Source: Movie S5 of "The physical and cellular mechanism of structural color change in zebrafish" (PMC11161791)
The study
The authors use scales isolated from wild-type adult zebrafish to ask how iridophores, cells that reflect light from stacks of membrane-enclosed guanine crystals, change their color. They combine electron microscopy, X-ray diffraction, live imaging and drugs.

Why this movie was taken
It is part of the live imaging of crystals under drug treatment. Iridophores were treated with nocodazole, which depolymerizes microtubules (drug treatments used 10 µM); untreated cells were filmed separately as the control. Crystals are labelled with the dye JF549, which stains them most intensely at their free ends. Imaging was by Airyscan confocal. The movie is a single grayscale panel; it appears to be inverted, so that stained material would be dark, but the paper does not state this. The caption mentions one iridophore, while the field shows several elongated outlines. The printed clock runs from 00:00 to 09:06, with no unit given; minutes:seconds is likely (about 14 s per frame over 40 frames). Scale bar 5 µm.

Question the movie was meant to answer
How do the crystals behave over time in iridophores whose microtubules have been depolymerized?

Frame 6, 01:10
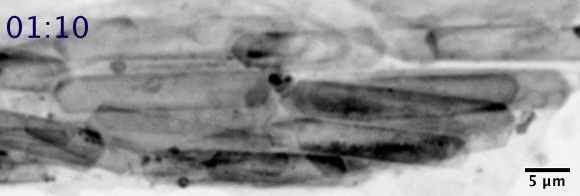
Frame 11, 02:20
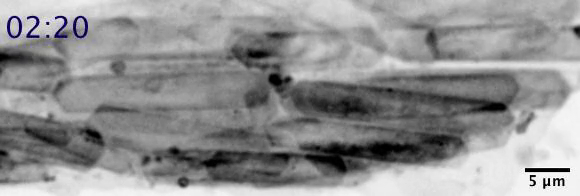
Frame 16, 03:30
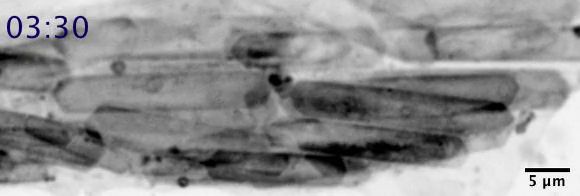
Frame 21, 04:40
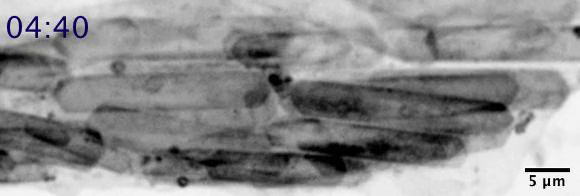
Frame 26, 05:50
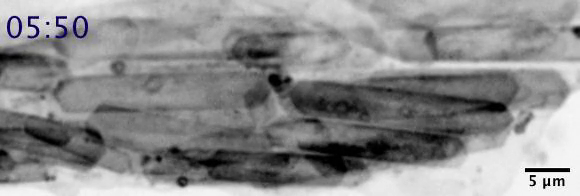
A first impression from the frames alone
The dense patch is lost and gained in fixed places, not carried along the plate. Seen: the patch starts as a ragged, nearly continuous band. By about 03:00-04:40 it has separated into an inner mass and an outer island. The outer island stays at nearly the same place and shrinks in place until it is almost gone by 09:06, while the inner mass fills its pale gaps and becomes smoother. The roughly 3.5 µm centre shift in the notes therefore seems to come from local loss and gain, not from a patch travelling. Inference: a gap or contact zone between two membrane-wrapped plates may be closing at one end and opening at the other (a slow hinge or zippering), with a ragged front like a receding thin film. This would be passive rearrangement without plate displacement. Simple bulk transport of one stained patch fits less well; a slanted surface passing through the optical section remains a strong alternative.

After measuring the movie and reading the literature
Dark patch fades and fills over still crystals
In one field filmed after a microtubule-dissolving drug, the dye-dark zone on one crystal plate crept along and across it over nine minutes while most of the plate's fine texture stayed in place, and one imaging plane cannot tell whether the focus, the tilt or the dye changed.

The limits come first. This is one patch in one movie, without a z-stack, reflectance channel, dye-recovery test or vehicle control, so the cause is untested. The island at the centre of the claim also fails the strictest texture test: its core matches poorly with itself at zero shift (0.33) and best at an outward shift that fits neither account.

The paper asks whether crystals still travel when microtubules are gone, and answers that they are nearly immobilised. The reader noticed a densely stained patch that still changes, and suggested local loss and gain rather than transport.

Broadly that holds. The field does not drift sideways. The patch's centre moves about 1.9 µm, not 3.5 µm. In 11 of 12 boxes, three of four on this plate, fine texture is still within two pixels of its place after nine minutes, also when clipped pixels are left out. Synthetic patches moved wholly or half by 16 pixels are detected; the real data show no such peak. The untreated movie is a clean moving control in only one of three bands.

The description needs changing. The pale gap between inner mass and island is there from the first frame at about the same depth, so nothing splits, and that gap does not fill. The outer boundary recedes inward by 4-7 µm depending on threshold, while the core darkens and then fades. The band also moves crosswise by up to 1.2 µm, and peak stain passes from outer to inner end. What is seen is a contrast boundary moving over mostly still texture, exaggerated by clipping and a general rise in stain.

The simplest cause, about even odds, is a sloping stack shifting slightly relative to the optical section. Crystals slope in the paper's sections, by about 13 degrees, so 0.3 µm of axial movement would cover the crosswise part (inference). Change is field-wide. Against one uniform drift, half-times differ from frame 11 to 20, one plate changes in the opposite sense, and landmark sharpness is mixed. A real change of tilt or spacing remains possible; a hinge or zipper is one untested version.

Two of seven sampled plates show both gain and loss. Whether untreated cells do so cannot be told, because their plates move. In the passages, legends and figures opened, the paper does not report it, and the searches found no match. The effect is real but probably ordinary; a z-stack during nocodazole would decide.

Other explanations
1. Real change of tilt or spacing between plates, including the reader's hinge/zipper: about 25%. FOR: still texture, progressive ragged boundary, unequal half-times, different senses in different plates. AGAINST: no gap or angle measured; change is field-wide; link between gap width and JF549 signal untested. Tilt and focus drift give the same xy picture.
2. Dye or membrane material redistributing, binding or bleaching: about 13%. FOR: gain and loss at fixed places; stain rises in a distant plate. AGAINST: bleaching alone cannot give gain; FRAP not available.
3. Interference near crystal mirrors: about 7%. FOR: dye near a reflector gives such height contours. AGAINST: no periodic fringe set measured.
4. Bulk transport of the patch: about 4%. AGAINST: no peak near -16 px in the real data although fully and half-moving synthetics give one. FOR or unresolved: the island core fails the texture test, and a featureless stained layer could slide unseen.
5. Display alone: about 1%. Clipping and rising stain exaggerate the filling, but opposite-signed change survives normalisation.

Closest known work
Nearest: PMC11161791 (source, opened): same movie; same is the near absence of plate translocation; left as new is that stain contrast still redistributes over plates that stay put, in one field.
PMC4258645 (passages opened): a mirror makes height contours in confocal membrane fluorescence; a possible optics, but red cells, no such time course.
PMC8025298 (passages opened): seconds-scale reflected flashing in fish iridophores; different signal and time scale.
PMC12464799 (passages opened): zebrafish crystal growth; not contrast drift.
PMC7858599, PMC10899616: search hits only, not opened.
Seven searches, matching titles and abstracts only, returned no report of this.

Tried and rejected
Lateral drift: rejected. Bulk transport of the whole patch: disfavoured by synthetic controls and one clean S4 band; not settled for the island core. Gain or clipping alone: rejected by normalised opposite-signed change and by texture in unsaturated pixels. Landmark sharpness as a focus test: mixed, 2 of 6 fall over 20%, one rises 12%, 3 change under 10%; my first wording 'hardly changes' was wrong. Shared timing as proof of one motion: unusable, since detrended traces follow the reference trend and frame-difference correlations of the patch are weak. Gap as a new split: rejected, present from frame 1. Absence in S4: not decidable.

